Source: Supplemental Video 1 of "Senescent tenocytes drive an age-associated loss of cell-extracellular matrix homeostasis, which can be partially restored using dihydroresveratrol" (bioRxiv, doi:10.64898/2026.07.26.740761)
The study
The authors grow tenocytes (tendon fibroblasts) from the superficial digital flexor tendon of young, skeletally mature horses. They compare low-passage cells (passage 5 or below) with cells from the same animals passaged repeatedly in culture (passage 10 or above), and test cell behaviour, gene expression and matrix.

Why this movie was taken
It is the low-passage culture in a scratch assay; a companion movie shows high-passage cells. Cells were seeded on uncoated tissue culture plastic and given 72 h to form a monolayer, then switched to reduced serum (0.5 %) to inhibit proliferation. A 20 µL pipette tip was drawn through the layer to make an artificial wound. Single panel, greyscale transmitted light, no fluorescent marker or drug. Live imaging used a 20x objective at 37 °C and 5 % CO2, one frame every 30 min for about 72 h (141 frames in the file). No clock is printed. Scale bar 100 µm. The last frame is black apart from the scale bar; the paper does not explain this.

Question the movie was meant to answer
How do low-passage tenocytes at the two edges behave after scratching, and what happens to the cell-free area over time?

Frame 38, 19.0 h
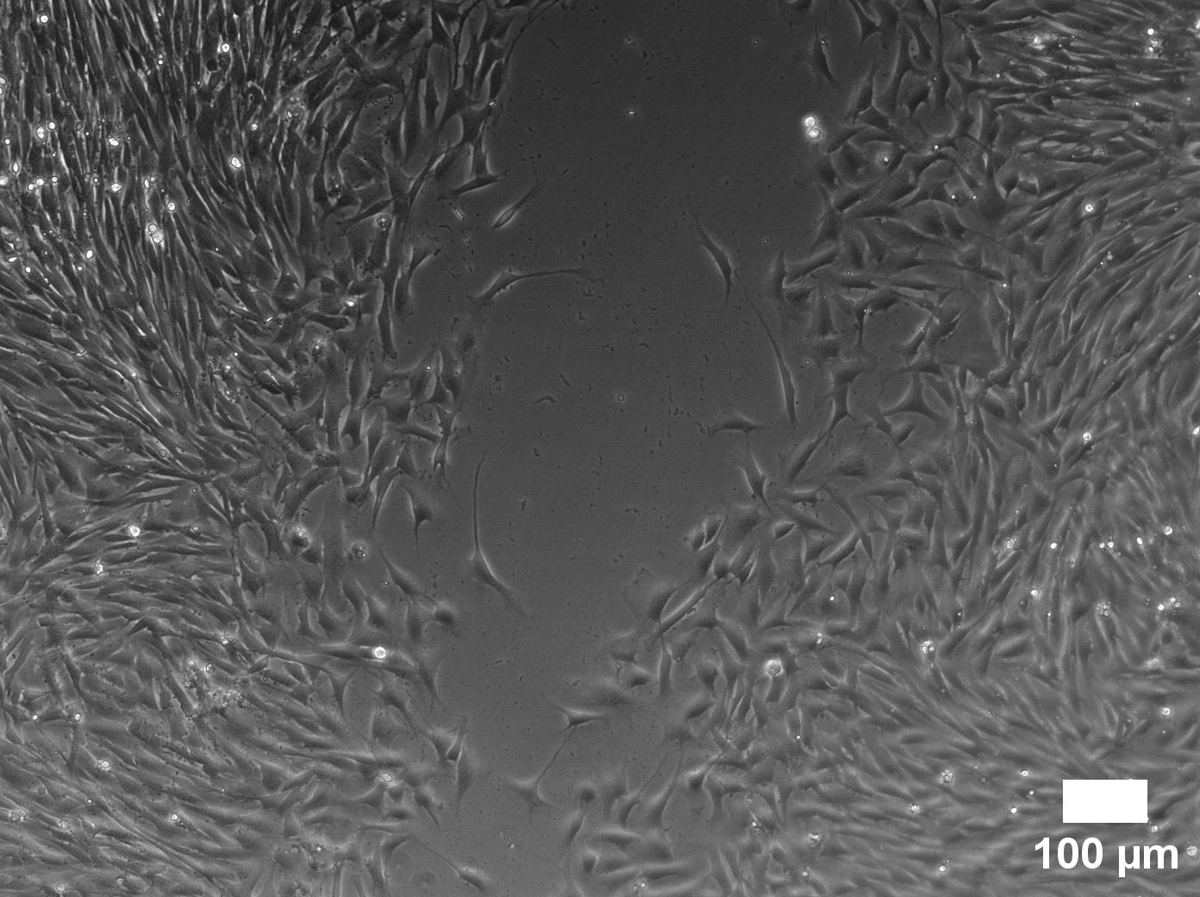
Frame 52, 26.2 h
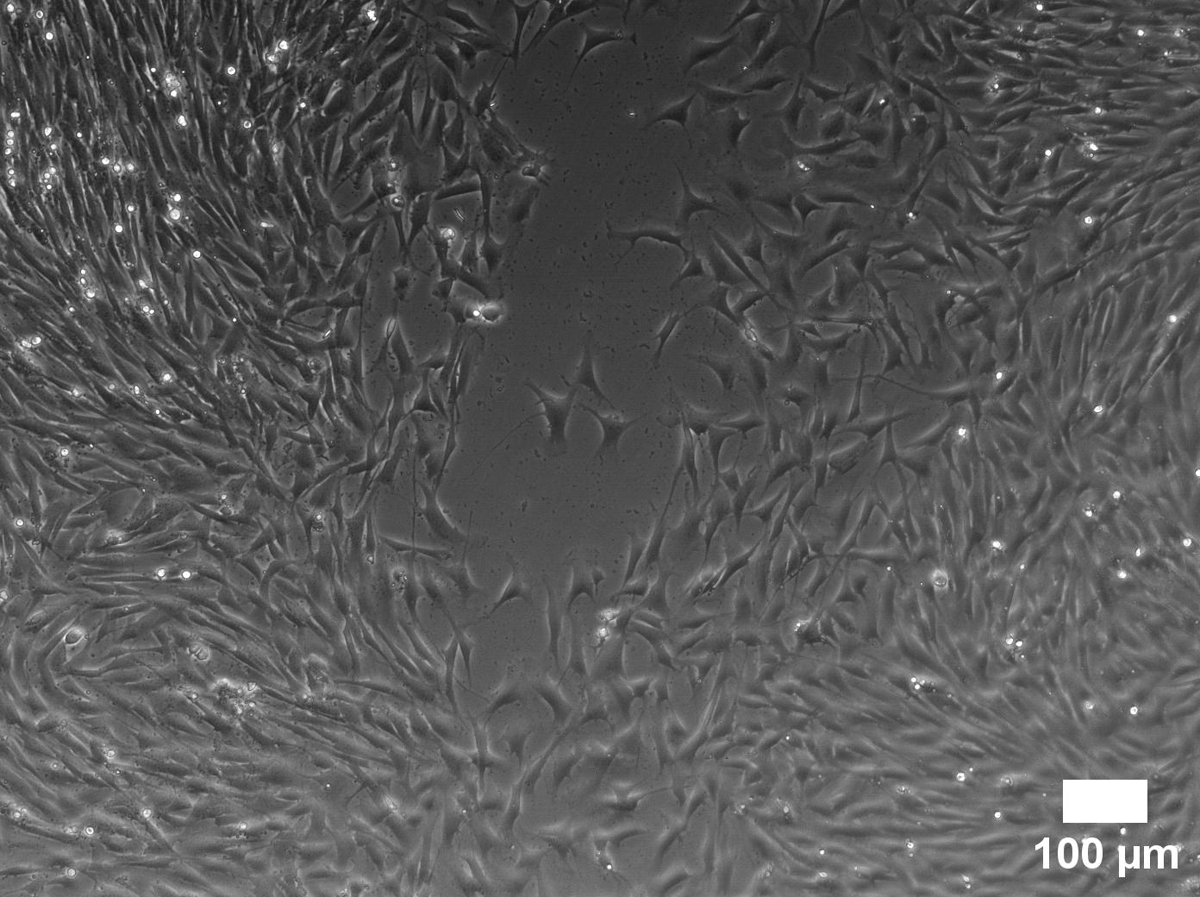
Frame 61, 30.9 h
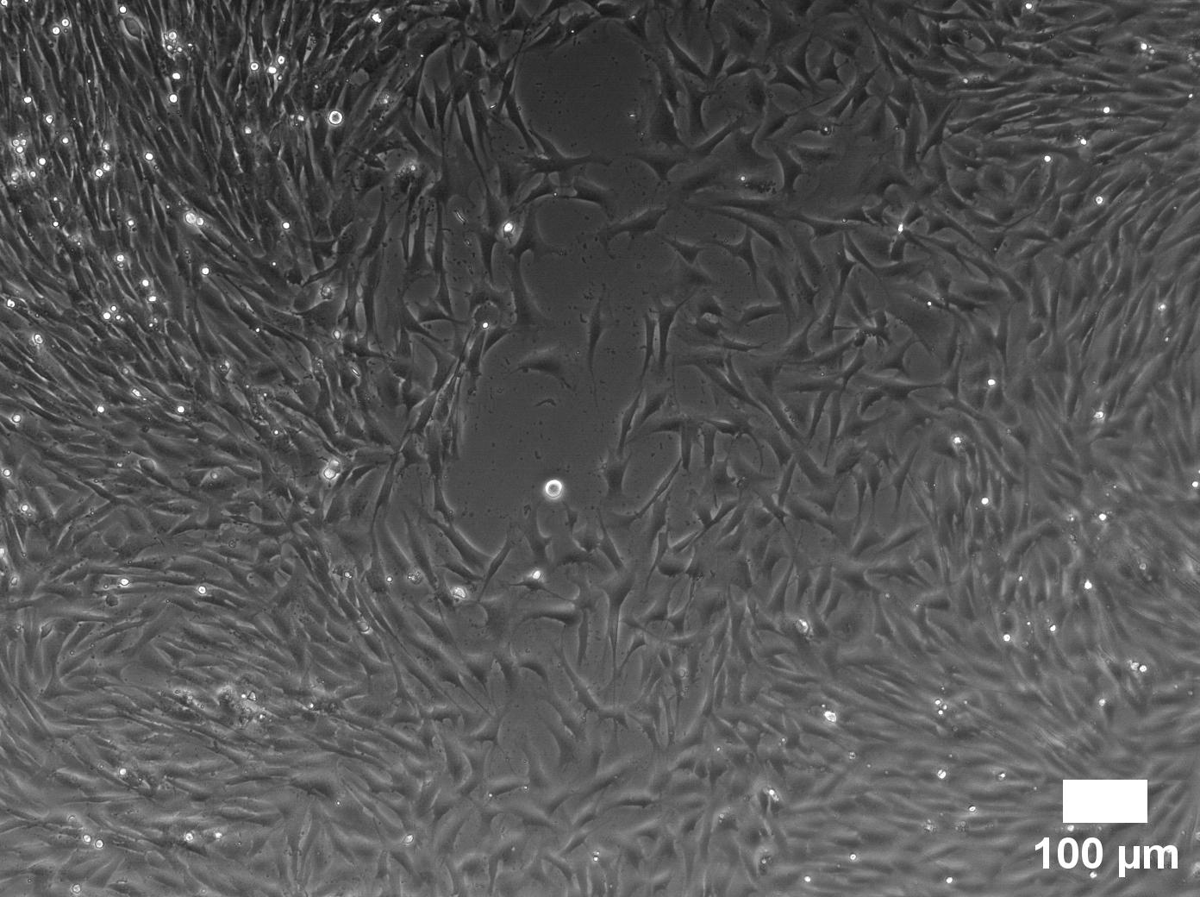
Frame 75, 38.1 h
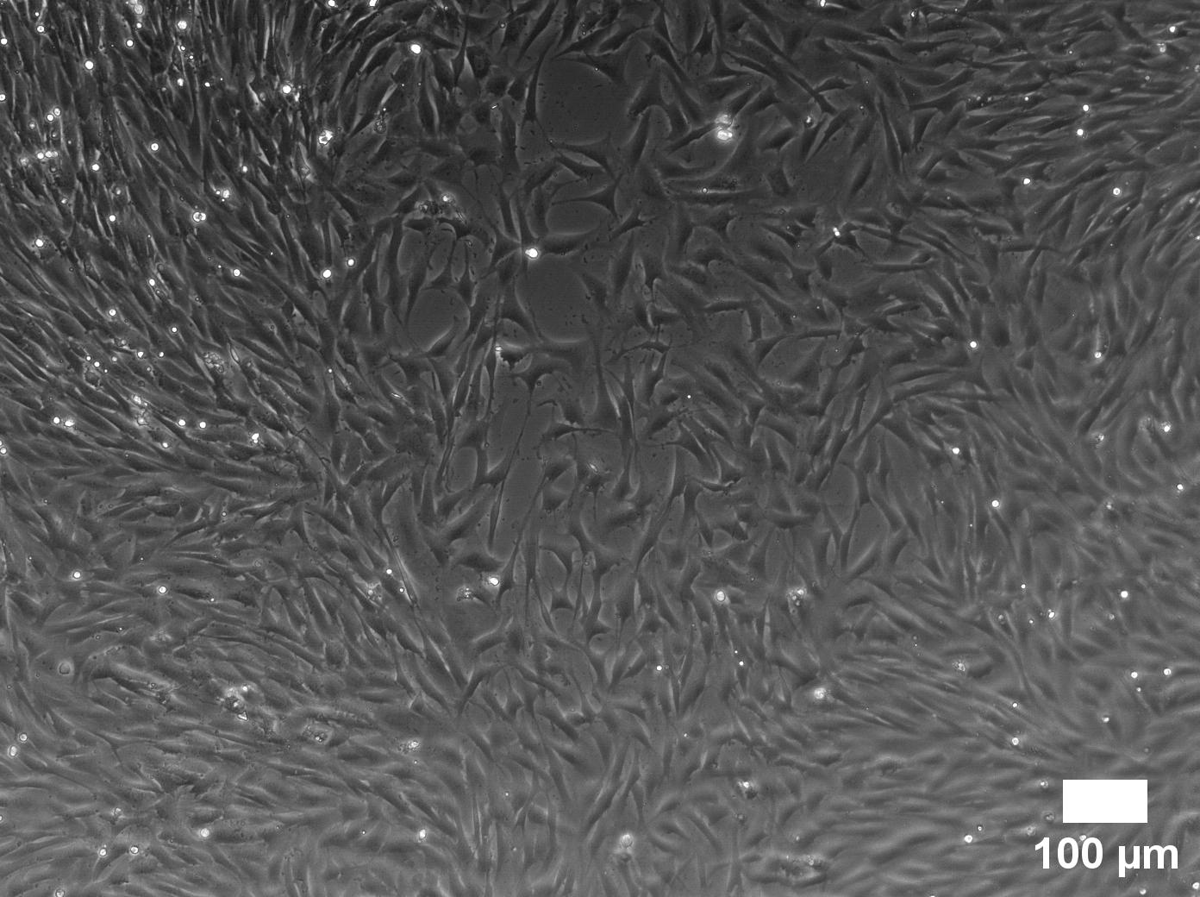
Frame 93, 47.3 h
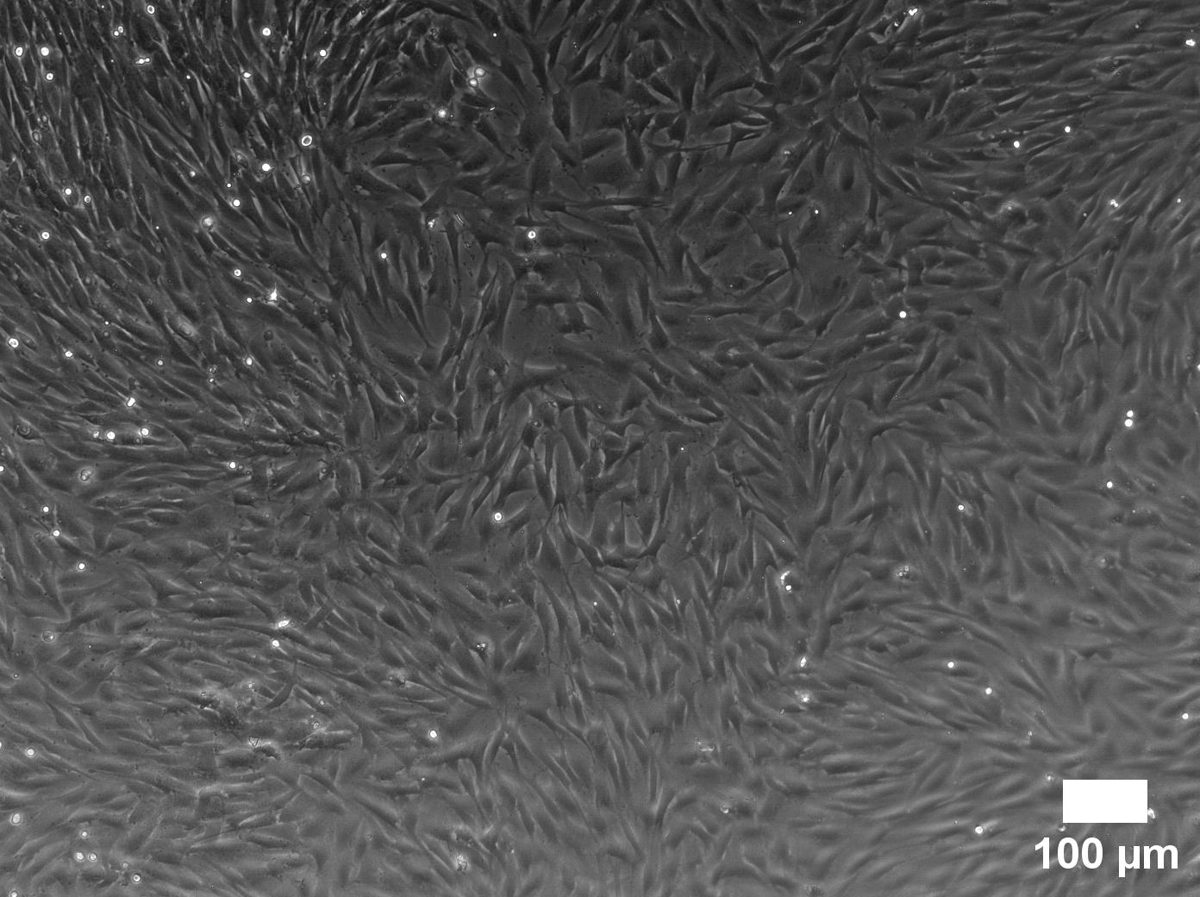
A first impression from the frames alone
A rough, bright, granular patch stays in one place in a swirl of the left sheet for more than a day. Seen: a patch of textured, bright material roughly 100 µm across is recognisable from about 19 h (probably from 14–16 h) to at least 47 h in nearly the same place. Similar texture is still nearby late in the movie. The cells around it curve, as at a swirl or orientation defect. The notes track single bright bodies and a different jumbled patch at the left middle, but not this one. Established: in other spindle-cell monolayers, orientation defects can gather cells, promote multilayering or concentrate extrusion. Inference: the tenocytes may be piling up or being lost at a long-lived defect core, an early nodule-like structure. A clump of debris from the scratch stuck to the cells is the main alternative.

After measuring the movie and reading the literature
Lasting bright patch traces back to scratch edge
A rough bright patch seen for more than a day in a healing tendon-cell layer most likely began as damaged material at the scratch edge that advancing cells carried into the gap, and no swirl centre was found at it in the frames where it was reported; what it is made of was not tested.

What the patch is made of, and whether cells are stacked there, cannot be tested in this movie. Where it came from can be examined, for one patch.

The patch is real. A granular bright area stands out in the lower left at frames 38-93. Its reported place and history are wrong. It is not behind the original margin but 115-140 µm in front of it, on plastic that was bare in frame 1. It is already there before 14 h: by eye it joins bright crumpled material on the cut edge in frame 1. It moves about 150 µm by frame 38 and then about 30 µm net to frame 93.

The best marker is a triangular particle lying loose in the gap in frame 1. Its outline is clear in about 41 of 57 hand-placed crops; frames 11-18 are the weakest stretch. It stays within 25 µm of the patch centre in 8 of 8 sampled frames 20-75, then separates to about 50-60 µm. Separate pieces converge over frames 29-41 into the compact patch.

Several results limit the claim. Optical flow carries the patch back to the edge clump, but a quarter to a third of ordinary points also return to the edge; only 7-11 % reach the clump band, and the flow drifts by up to 25 px. Followed forward, at most 2 of 13 bright edge peaks end on strong texture, so a lasting clump is unusual. Another bright object joins at frames 33-36, so not all the material need be from the edge.

The defect idea fails its main test. The nearest defect is at least 190 µm away in 13 of 13 sampled frames 38-93, and rings round the patch enclose no charge in 0 of 18 tests at three of those frames (that is, none of 18 was charged). Earlier it is less clear: distances fall to 90-118 µm in three frames, some rings read +1/2, and order at the patch is usually lower than in the sheet. Cells do bend round the material early, but the material is there first.

One clump in the high-passage movie behaves similarly (1 of 1 movie). The paper's scratch panels, 4A and S3A, do not mark such material, and no wash is described. Dead cells along scratch borders of equine tenocytes are known (PMC6718675); defect-driven bilayering is known in myoblasts (PMC10019763).

Seen: edge continuity, transport, merging, no defect at the reported frames. Inferred: edge origin of most of it, 0.87. Untested: composition, layering and what gathers the pieces.

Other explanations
(a) Multilayering or nodule at a stationary orientation defect: 0.05. For: cells curve round the patch early, some +1/2 readings at frames 8-24 and 34; order lower at the patch in 15 of 18 frames. Against: no defect within 190 µm in 13 of 13 sampled frames 38-93; 0 of 18 ring tests at frames 38, 46, 54; material visible beforehand. (b) Local cell death or extrusion in the sheet supplying most of the material: 0.05. For: a bright object joins at frames 33-36. Against: patch already present. (c) Floating debris settling: 0.02; many loose bodies exist, but continuity argues against it. (d) Focus or display artefact: 0.01. Separately, a living crumpled-cell mound within the edge material cannot be excluded and is compatible with the main explanation.

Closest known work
PMC6718675 (opened at passages): equine tenocytes, passage 4-5, pipette or magnet scratch; propidium-positive dead cells accumulate along the border at 0, 8 and 24 h, unlike with insert gaps. Same: species, cell type, assay, damaged material at the margin. Differs: washed twice, endpoint stain, no clump followed into the gap. Left as new: only that one clump was carried about 150 µm and lasted more than a day, a minor technical detail. PMC10019763 (opened at passages): myoblasts bilayer at stationary +1/2 defects; differs because no defect is found at this patch in the reported frames. PMC12247727 (abstract only): apoptosis changes at glioma defects; same difference.

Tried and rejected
Automatic particle tracking (lost by frame 4). Patch following by texture maximum (drifts late). Back-flow as proof by itself: the null in a check shows many points return to the edge, so it is kept only as support. Forward flow of 13 edge clumps: at most 2 end on top-decile texture, so I no longer say that edge clumps generally persist. Searches on debris clearance and tenocyte nodules found nothing closer. Not possible here: vital or caspase stain, depth imaging, unscratched control.

